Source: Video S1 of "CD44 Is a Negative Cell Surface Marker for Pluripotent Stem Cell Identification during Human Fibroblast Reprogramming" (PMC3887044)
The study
The authors reprogram human neonatal foreskin fibroblasts (BJ strain) towards induced pluripotent stem cells and look for cell surface markers that help tell cells in different states of reprogramming apart in the culture dish.

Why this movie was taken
It follows one field of a live culture during reprogramming and then stains the culture for one candidate surface protein. BJ fibroblasts were transfected with episomal reprogramming vectors, reseeded a week later on a layer of mitotically inactivated mouse embryonic fibroblasts (feeder cells), and imaged in phase contrast (grey) every 4 hours for 2 weeks. CD44 immunofluorescence (green) was then imaged; CD44 is a surface glycoprotein that serves as a receptor for hyaluronic acid. Human cells and mouse feeders are not labelled separately. Single panel with black borders; the first frame is grey phase contrast and the last is green fluorescence. No clock or scale bar is visible in the first or last frame, and many frames are repeats.

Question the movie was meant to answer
How does the culture change over the imaging period, and how is CD44 distributed across the field at the end?

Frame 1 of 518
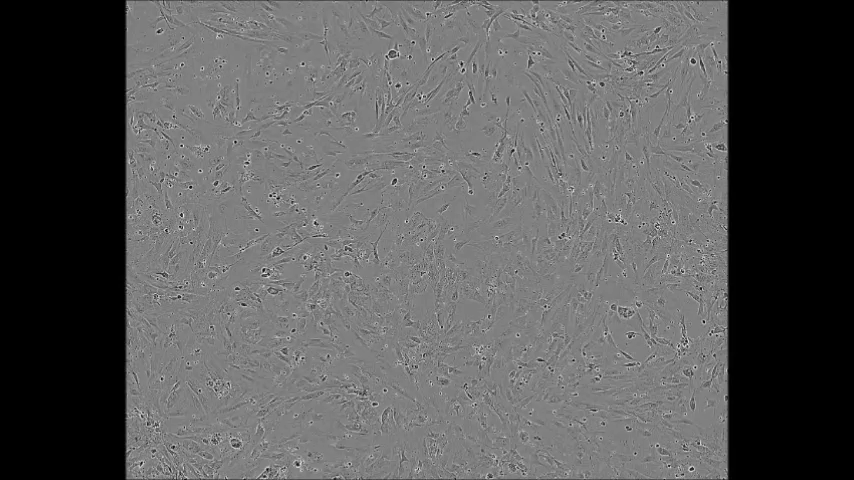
Two mesenchymal populations share this dish: human BJ foreskin fibroblasts carrying episomal reprogramming vectors, and mouse embryonic fibroblasts that can no longer divide but still supply matrix, growth factors and an adhesive surface. The episomes express reprogramming factors without needing to integrate and are gradually diluted as cells divide. In other reprogramming work, a small minority of fibroblasts shut down their mesenchymal programme, undergo a mesenchymal-to-epithelial transition, proliferate fast and pack into tight colonies, while most stay fibroblastic or stall part-way. CD44, a hyaluronic acid receptor, is typically abundant on fibroblasts, so the experiment asks whether its surface level distinguishes cells that have left that state from those that have not.

At the start the culture is still mesenchymal. Spread, spindle-shaped cells cover most of the surface, aligned in local streams as fibroblasts do when they crowd their neighbours, with thinly covered gaps between them. No compact, sharply bordered colony is visible. Many small, rounded, refractile bodies and granular patches are scattered among the cells, probably dying or poorly attached cells and debris left by transfection and reseeding, though some could be dividing cells. Shape alone cannot separate human cells from feeders, and any cell already committed to reprogramming is not yet recognisable.

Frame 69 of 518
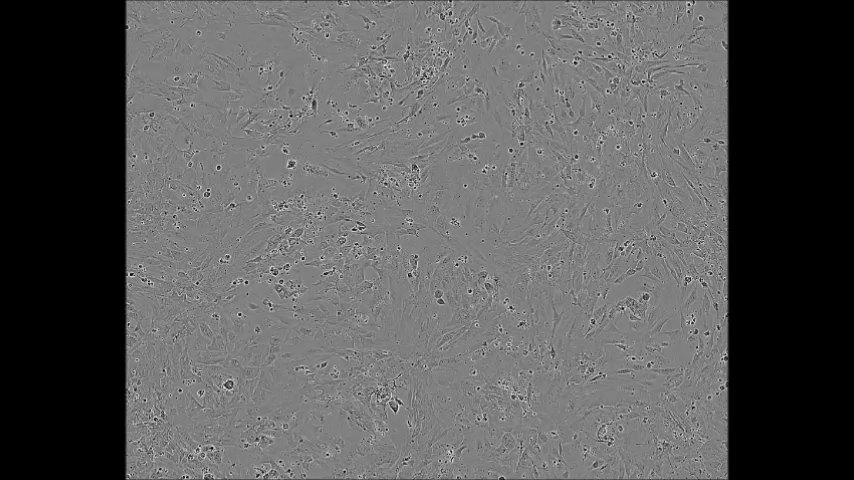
The culture is still mesenchymal, but its cells are moving and turning over, and no population has yet condensed into a bordered colony. Elongated fibroblasts persist throughout, yet the streams they form have shifted and some have broken up, as expected of migrating cells that keep realigning with their neighbours.

Rounded, refractile cells and fragments have gradually become about half again as numerous, gathering in loose groups among the spread cells. Many are probably dying or detaching: forced expression of reprogramming factors is known to provoke p53-dependent arrest and apoptosis, and transfected cells or ageing feeders could also be shedding. Some may be in mitosis, but cells imaged every 4 hours can round up, divide and respread between images, so division and death cannot be separated here.

One group on the right, in a thinly covered gap, can be followed from a small rounded clump at the start: its cells flattened, then became a larger patch of short, angular cells in contact. These may be proliferating or early-transition cells, but they lack the tight packing and smooth border of an epithelial colony, so mesenchymal-to-epithelial transition is not yet demonstrated.

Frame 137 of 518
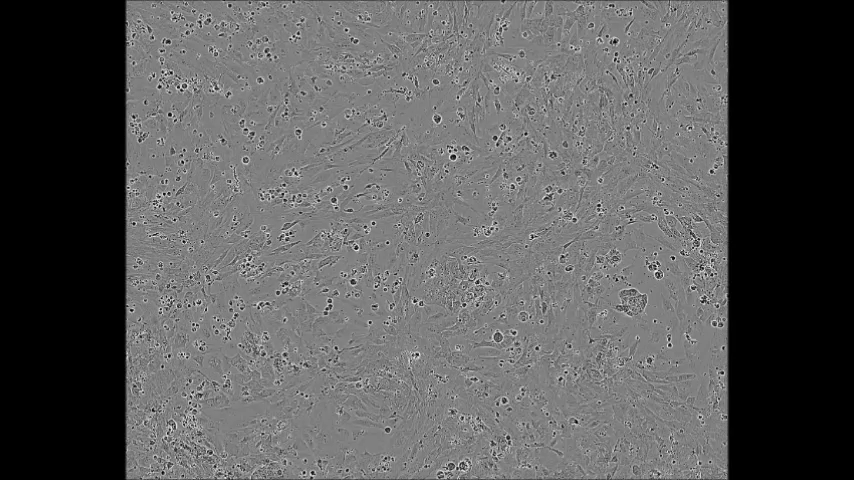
A few groups of cells are now staying together while the fibroblasts around them keep shifting. One loose cluster in the right half of the field has persisted and tightened into a small, lobed aggregate with a sharp edge, and a dense, granular patch has formed near the centre. Stronger cell-cell adhesion or local proliferation could produce either, so these are candidate early colonies. Clumped dying cells would also look refractile and granular, and the aggregate has not clearly grown, so mesenchymal-to-epithelial transition remains unproven.

The rounded cells came and went in pulses while the attached, aligned fibroblasts largely remained. Their number held steady at first, more than doubled in a single image, was back to its starting level in the next, and more than doubled again at the end of the interval. Each jump came with a displacement of the whole field, so plate handling or feeding probably stirred up loose, dying or freshly added cells rather than setting off a wave of death. Their number therefore reflects handling as well as shedding and is a poor measure of death rate.

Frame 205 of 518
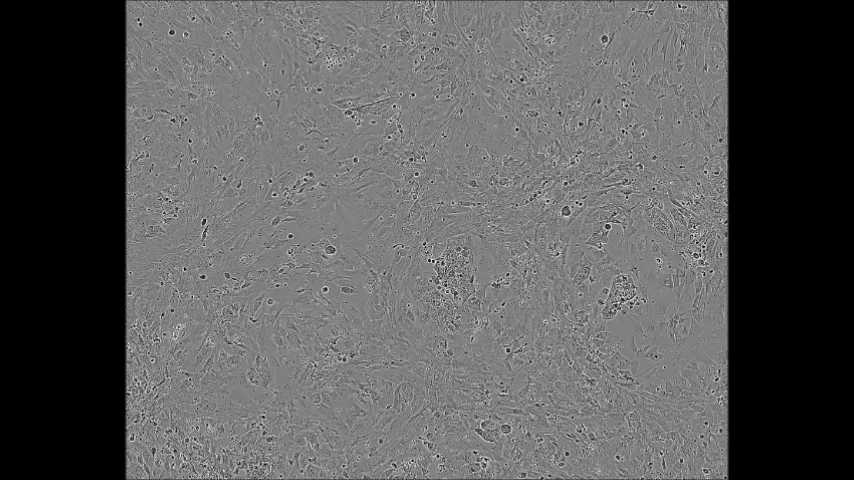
Two clusters now behave like living, adherent cell groups, while the mesenchymal layer closes in around them. The central granular patch drew together into a compact mass with a clearer edge, then loosened at its border by the end of the interval. The lobed aggregate to its right went the other way: it began rounded, then flattened and became elongated and angular, as though its outer cells were gripping and pulling on the substrate. Such reshaping makes a passive clump of dead cells less likely, though dying cells may be mixed in. Neither group shows steady expansion or the smooth-edged, flat sheet of a mature iPSC-like colony, so they could be partially reprogrammed or simply aggregated cells.

Rounded cells fell early, probably at a medium change, and this time did not rebuild to their former number, suggesting less shedding or more frequent washing. Spread cells now fill many gaps; because feeders cannot divide, proliferating human cells probably contribute, along with migration and spreading.

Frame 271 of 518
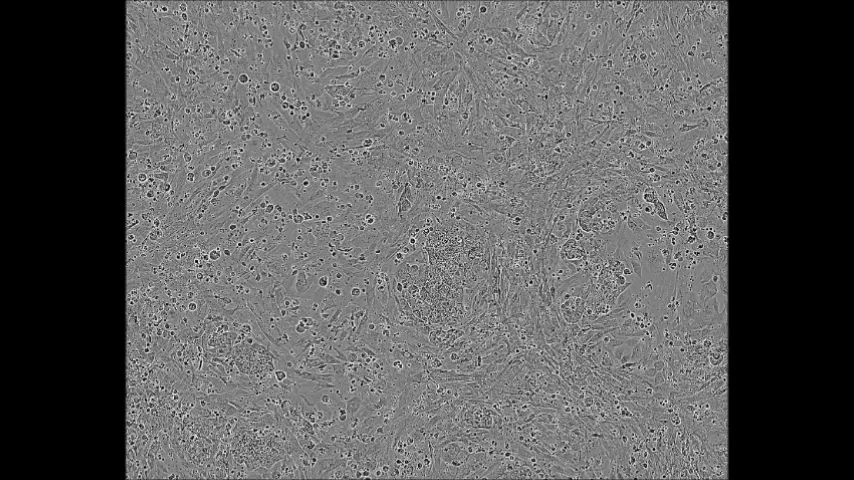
The central cell group is now growing as a true colony. Its ragged mass resolved into two compact lobes, which filled part of the notch between them and merged into one broad patch of small, tightly packed cells about twice its area at the start of the interval. Sustained enlargement with close packing fits proliferating cells that have strengthened cell-cell adhesion, as in mesenchymal-to-epithelial transition, though recruitment and spreading could contribute, and shape cannot establish pluripotency. The loosening I noted earlier at its border was probably the start of this outgrowth.

Surrounding fibroblasts curve around the colony, probably realigning along its advancing edge. Smaller compact islands have emerged to its right and in the lower left, while the lobed aggregate has flattened into a broader patch, so reprogramming-like change is appearing at several sites.

Rounded cells abruptly doubled for a single image early in the interval and vanished by the next, then became abundant across the whole field again in its last image. So brief a pulse suggests loose cells stirred up by handling. Widespread shedding or death, or fresh feeder addition, could also explain the last one, and none of these can be confirmed here.

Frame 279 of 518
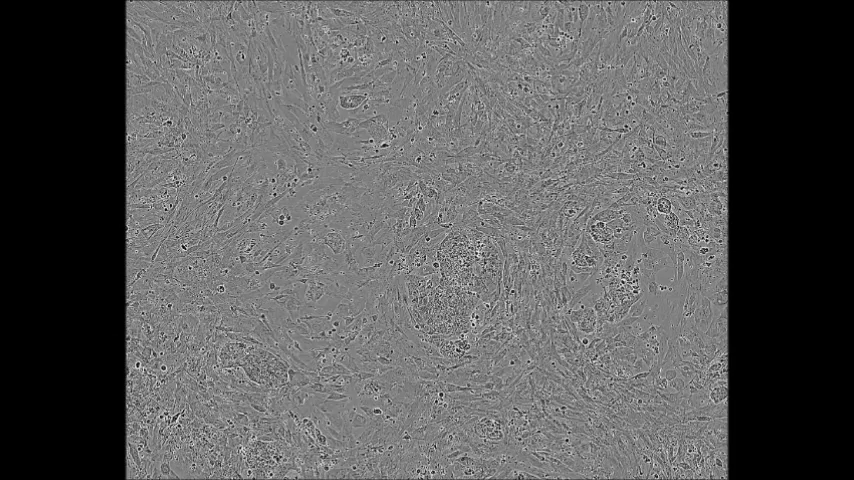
The culture has lost most of its rounded cells while the attached populations stay in place, so the earlier surge was mainly a loosely held or not-yet-attached population rather than collapse of the layer. A medium change washing away dead or floating cells fits the abrupt loss. Had fresh feeders been added, some could instead have attached and spread; the fibroblast layer is now easier to see, but that does not prove it gained cells. The whole field is slightly displaced, also consistent with plate handling, so the colonies' shared shift is not migration.

The central colony has persisted through this clearance, as firmly adherent cells would. Its tightly packed cells now show a clearer border, still curved around by fibroblasts, but little new area. Its two lobes remain distinguishable, so the fusion I described earlier was incomplete. The lower-left island also has a sharper edge, while one small cluster on the right has drawn into a rounder, denser knot, probably by cell contraction or stronger cohesion.

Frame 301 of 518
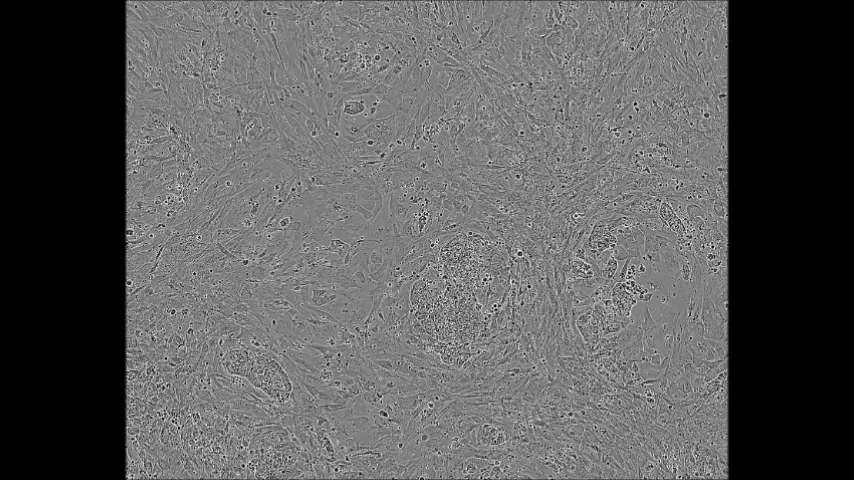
The central colony is consolidating into a single epithelial-like sheet. The cells between its two lobes have packed together so that only a shallow notch remains, and the small group at its lower tip has become continuous with the main mass. Its outline has grown only slightly, so stronger cell-cell adhesion and local filling-in, probably helped by division, explain this better than rapid outward spread. The right flank is still indented, with rounded cells that could be dying or dividing.

The lower-left island has gained a smooth, continuous edge, as expected if tension along cohesive border cells evens out the margin.

The right-hand cluster behaves differently: its looser cells have drawn into several dense clumps and left more bare substrate beside them, suggesting contraction or detachment rather than expansion. The nearby knot I described as rounding up soon elongated again, so that compaction was reversible. Fibroblasts still stream between these groups and curve around the central colony.

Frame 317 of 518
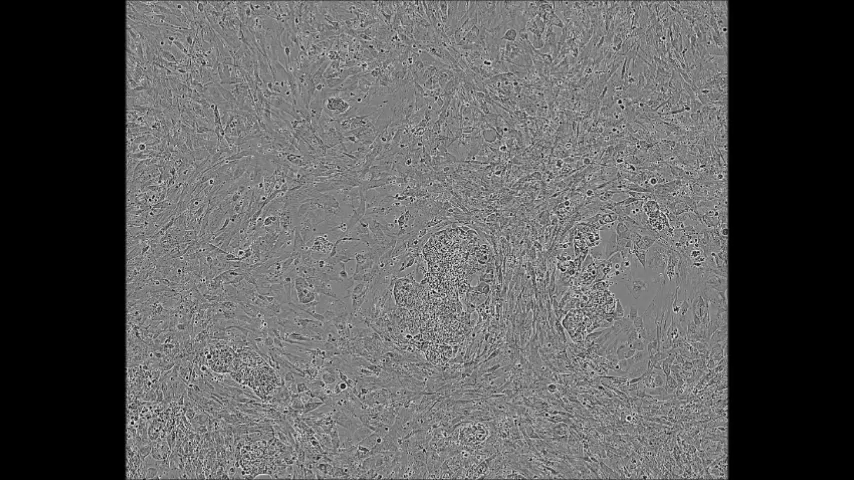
The central colony is now becoming denser rather than wider. Its cells look more tightly packed and refractile while its overall footprint barely changes, consistent with division inside a cohesive sheet hemmed in by aligned fibroblasts, or with contraction that thickens it. The notch on its left has deepened again, leaving two lobes joined by a broad waist, so the smoothing I described in the last note did not last. Large, smooth, rounded cells or vacuole-like spaces now line its indented right flank, possibly stressed, dying or differentiating cells.

On the right, the separate clumps have rejoined into an almost continuous, ragged chain; its lower part first gathered into a smooth-edged island, then became irregular. My earlier contraction reading therefore described a reversible phase, and these cells keep remodelling their contacts. The bare area beside them persists, with a few thinly spread cells inside.

The lower-left island has also lost its smooth margin, suggesting that border tension is not yet stable, or that fibroblasts are overlapping its edge.

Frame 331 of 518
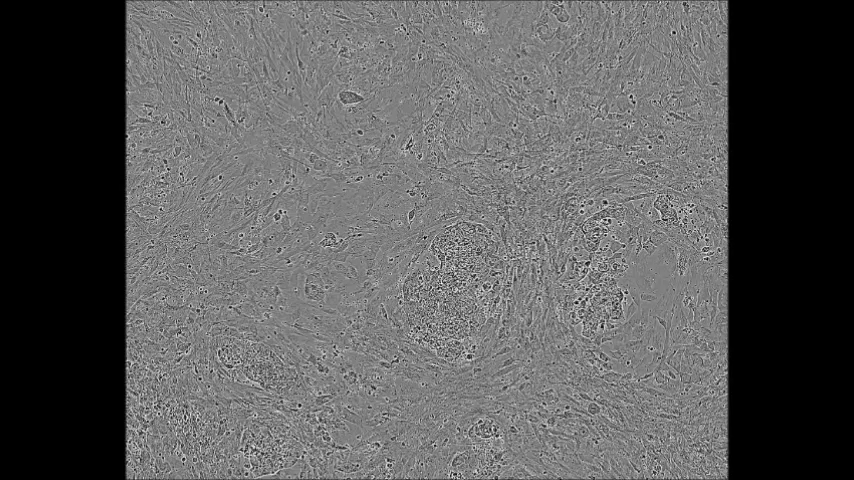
The central colony is again spreading as a cohesive sheet, mainly by filling in its own margins. Most of the large rounded cells or vacuole-like spaces along its right flank have gone, leaving one near the middle of that side, and small packed cells now occupy much of the indentation. On the left, the formerly distinct lower lobe has blended into the main mass, leaving only a narrow notch near the upper lobe. Division, together with cell spreading and tighter adhesion, probably drives this, so the compaction without widening that I described last time was only a brief phase. Fibroblasts still wrap the colony's edge and run as a dense, aligned band along its right side.

The right-hand chain remains ragged: its lower part stays packed, while its upper part is loose and mixed with rounded, possibly dying cells. Thin, spread cells have moved into the neighbouring bare area from its lower and outer edges, so the gap is being recolonised by mesenchymal-looking cells rather than by the compact cluster. The lower-left island persists but looks flatter and less refractile, with a blurred border.

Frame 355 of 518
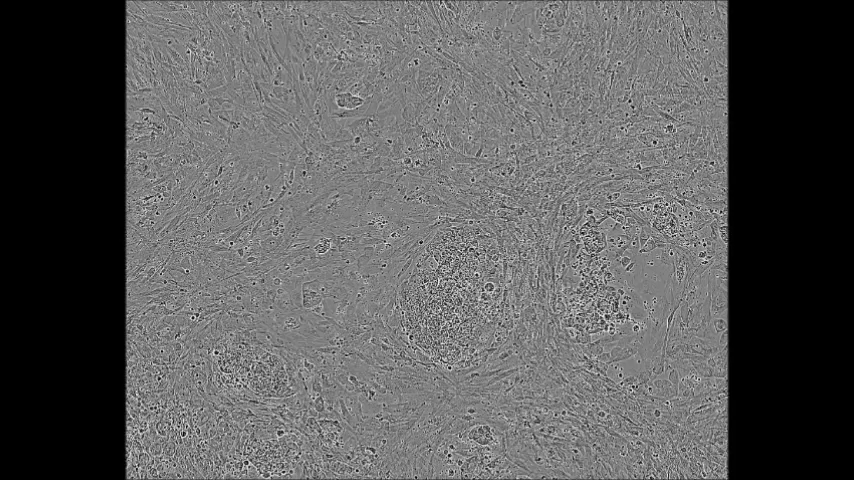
The central colony is approaching a single oval sheet. The notch beside its upper lobe persisted, but packed and flat cells have narrowed and blurred it to a small pocket between lobes that otherwise share one left margin. Division within the colony, plus adhesion between the facing edges, is probably closing it; tension along the joining border would favour the rounder outline. The right flank remains less orderly: rounded bodies come and go there, and a large, smooth, vacuole-like cell sits at its edge, perhaps stressed or dying. Fibroblasts still curve tightly around the colony.

The right-hand cluster is losing cohesion instead. Its upper knot first compacted, then loosened, while the lower part broke up into granular, rounded cells, some scattered onto the bare substrate, which suggests detachment or death. That gap has not clearly shrunk, so the recolonisation I described has stalled.

The lower-left island's two parts have joined into one denser patch, so its earlier flattening was temporary.

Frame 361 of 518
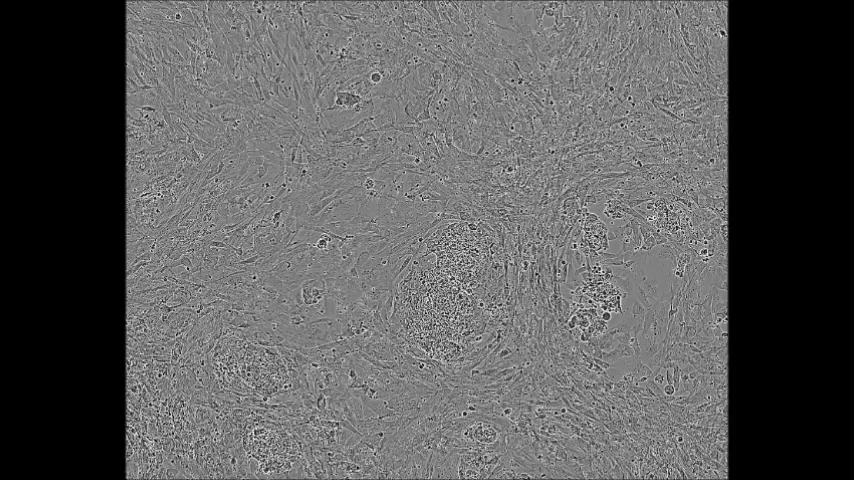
The right-hand cluster has contracted and shed loose cells, while most of the field stays steady. Its granular spread has drawn into separate clumps, opening bare substrate on the side facing the fibroblast band too, and its rounded bodies fell by about a third, including those that had scattered onto the bare substrate. Rounded bodies did not fall elsewhere, so local detachment of weakly held cells, with the survivors pulling on one another, explains this better than a wash of the whole dish. The breakup I described was therefore partial: some cells were lost, but the remainder still cohere. A few thin, spread cells remain in the gap.

One island along the lower edge also looks denser and more sharply bordered, but the lower-left island does not tighten with it, so there is no sign of a general contraction.

The central colony keeps its footprint. The pocket on its left has a crisp edge again, so the two lobes are still not fully joined there. Its vacuole-like cell has gone, and its right flank is less densely packed, grading into aligned fibroblasts that may overlap it. The main mass remains firmly attached.

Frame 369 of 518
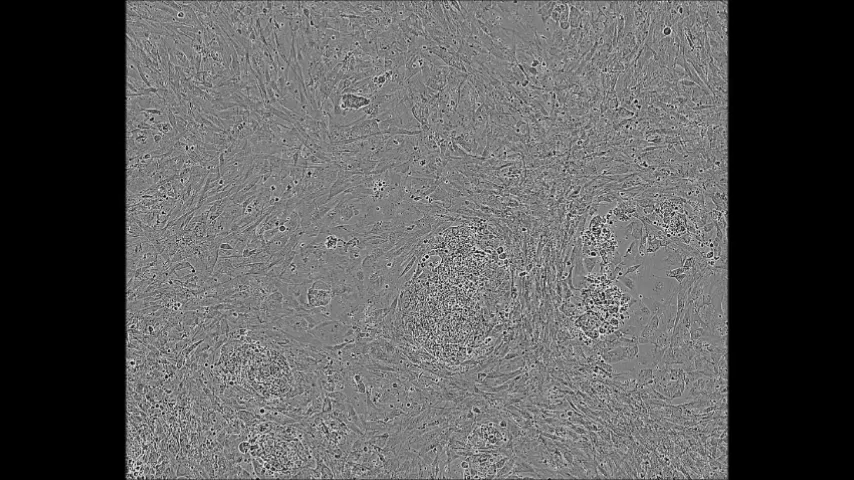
The central colony is rounding out while its neighbours go separate ways. Its right flank is fuller, giving a broader oval roughly a tenth larger, probably through division and respreading within the sheet. Packed cells have closed further around the pocket on its left, leaving a small, smooth space flanked by a few rounded cells; this could be the trapped remnant of the notch or a swollen, vacuole-like cell.

The right-hand cluster remains in two main clumps, but the lower one has gathered into a rounder, domed mass of individually refractile cells. Cells there are probably losing substrate grip while still holding one another, so stress or death is likely, though unproven. Beside it, thin, spread cells now occupy more of the bare substrate, so mesenchymal-like recolonisation has resumed after stalling.

The island along the lower edge that had looked denser is slightly looser, and the lower-left island is little changed. Such small local changes need no shared cause.

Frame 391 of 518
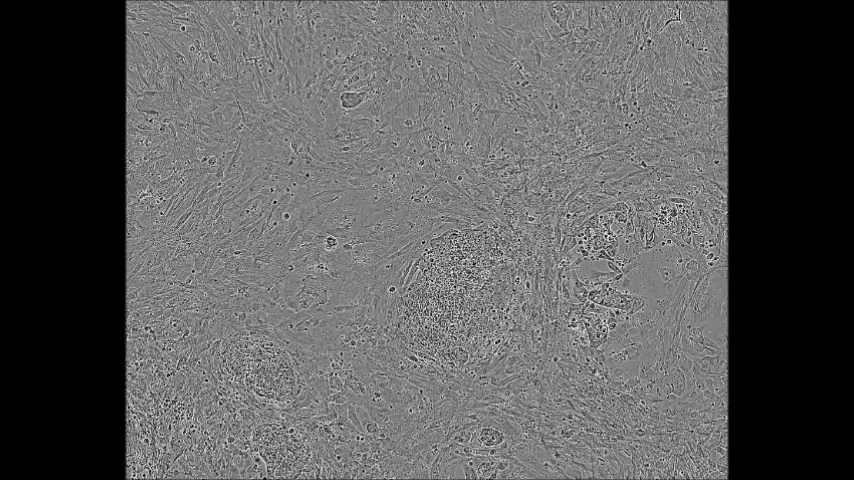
The right-hand cluster has lost part of its rounded population, exposing cells that still grip the substrate. Its lower domed mass first loosened, then changed abruptly between two images, leaving a tapered, cohesive arm reaching into the bare area and a smaller angular group below. Dying or weakly attached cells probably came off locally, because rounded bodies in the rest of the field did not decrease as a wash would predict, while the survivors spread and pulled. My reading of the whole dome as losing its grip was therefore too broad. The upper clump keeps its rounded cells, and a few spindle cells border the bare space opened between the two groups. Recolonisation of the wider gap has not clearly advanced.

The central colony closed its left-hand pocket early, and only a shallow indentation remains, so sustained cohesion now looks more likely. Its right flank still grades into fibroblasts, without clear outward growth. The lower-left island has become rounder and better bounded as fibroblasts curve around it, whereas the small cluster between these two colonies has flattened into its surroundings, so not every compact group is stable.

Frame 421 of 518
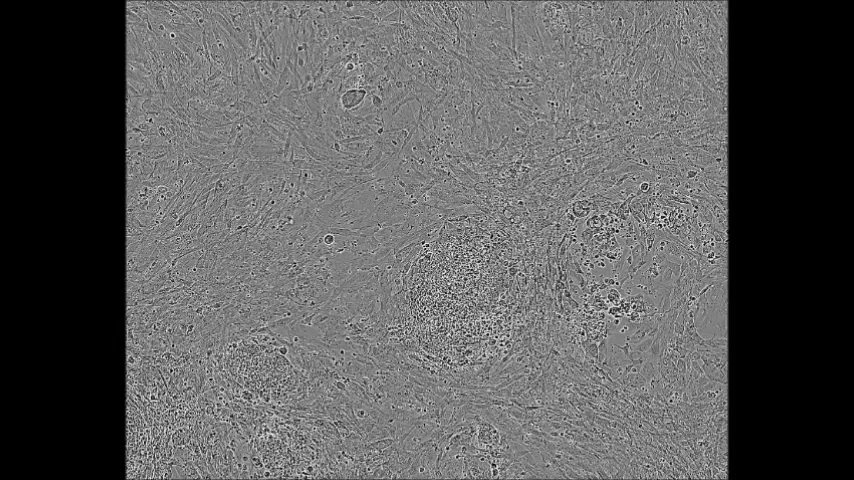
The right-hand cluster is failing as an adherent group while mesenchymal-looking cells take over its space. Its tapered arm first stretched into the bare area, then recoiled into a dense, refractile clump and finally broke into rounded cells, with others scattered around the upper clump. Loss of substrate grip followed by detachment or death fits this order, so the survivors I described as spreading and pulling mostly did not hold. Spindle and thin, spread cells now occupy much more of the gap, especially beside and below the cluster, so migration, probably with some division, has restarted recolonisation.

The central colony has instead kept its cohesion. Its left indentation has smoothed away, and small packed cells now extend further into the lower right flank, probably through continued division; the rounded cells among them there could be dividing or dying. Fibroblasts still border it closely.

The lower-left island and the small cluster near the lower edge have lost their sharp margins, so their compaction was again temporary.

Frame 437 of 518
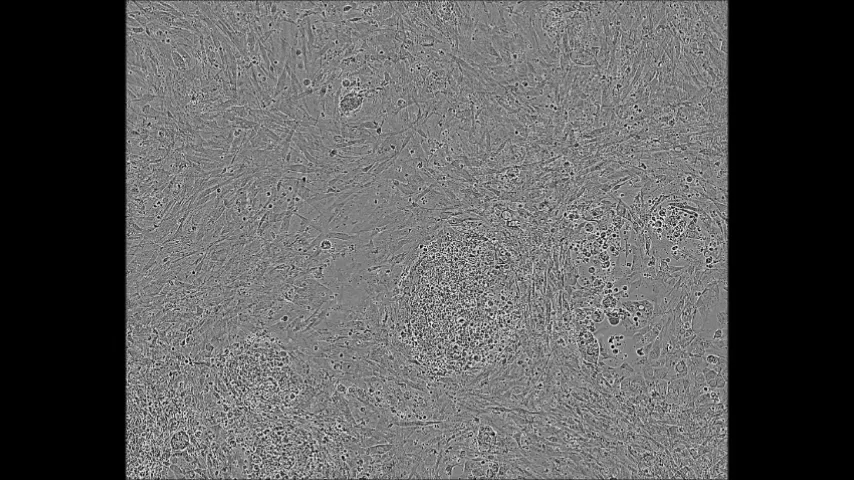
The central colony is holding together as one sheet while its margin becomes better defined. Its left and upper edges now form a smooth arc, and its lower right flank is fuller with small packed cells, against the parallel fibroblast band. Continued division, with tension along the cohesive border cells, probably explains this better than outward migration, as its overall footprint grows little.

The right-hand cluster keeps disintegrating: its dense lower clump first loosened into rounded cells, then left scattered bodies and a few larger, vacuole-like cells, consistent with detachment and death. Two small adherent remnants, one smooth-edged beside the fibroblast band and one flattened in the gap, show that failure is not complete. The upper clump at far right has instead gathered into a rounder knot wrapped by spindle cells. Bare substrate persists around the remnants, so recolonisation has slowed again.

Above the colony, a smooth, cyst-like body abruptly became granular and ragged, probably by collapsing or degenerating. The lower-left island remains blurred.

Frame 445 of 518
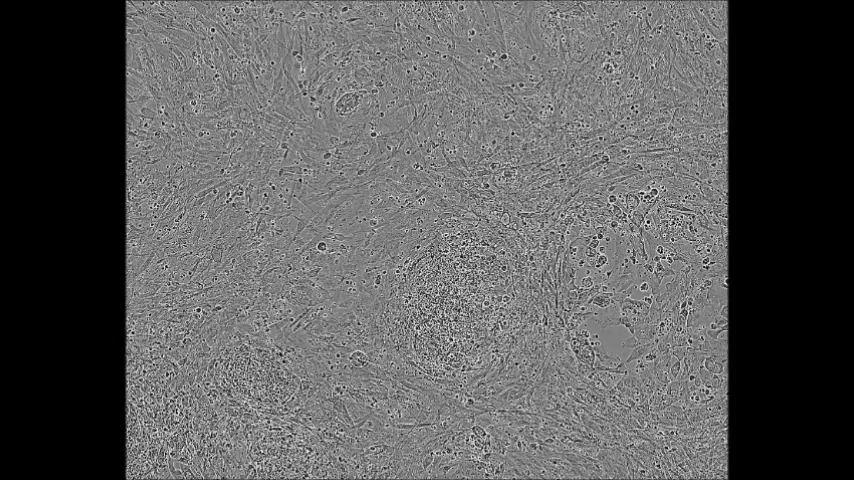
The right-hand cluster has lost some of its loosely held cells locally, leaving a patch of clean bare substrate where rounded cells sat. Across the rest of the field, however, small rounded bodies became more numerous, by about a quarter. A medium change washing the dish clean does not fit. Cells detaching and being scattered, perhaps by plate handling, or a wider rise in death would fit better. The remnant beside the fibroblast band stays attached but has become ragged. Thin, spread cells line the gap with angular, protruding edges, so they are probably migrating, though they have not closed it. The upper knot has loosened, making its rounding-up temporary.

The central colony keeps its core of small packed cells, but its right flank now looks flatter and grades more gradually into the fibroblasts, with fewer rounded cells. Cells there may have spread, or fibroblasts may overlap them; a focus shift could add to the softer margin, so the sharpening I described may not be lasting.

The cyst-like body above the colony is oval again but filled with rounded granules, so it did not simply collapse. The lower-left groups remain poorly bounded.

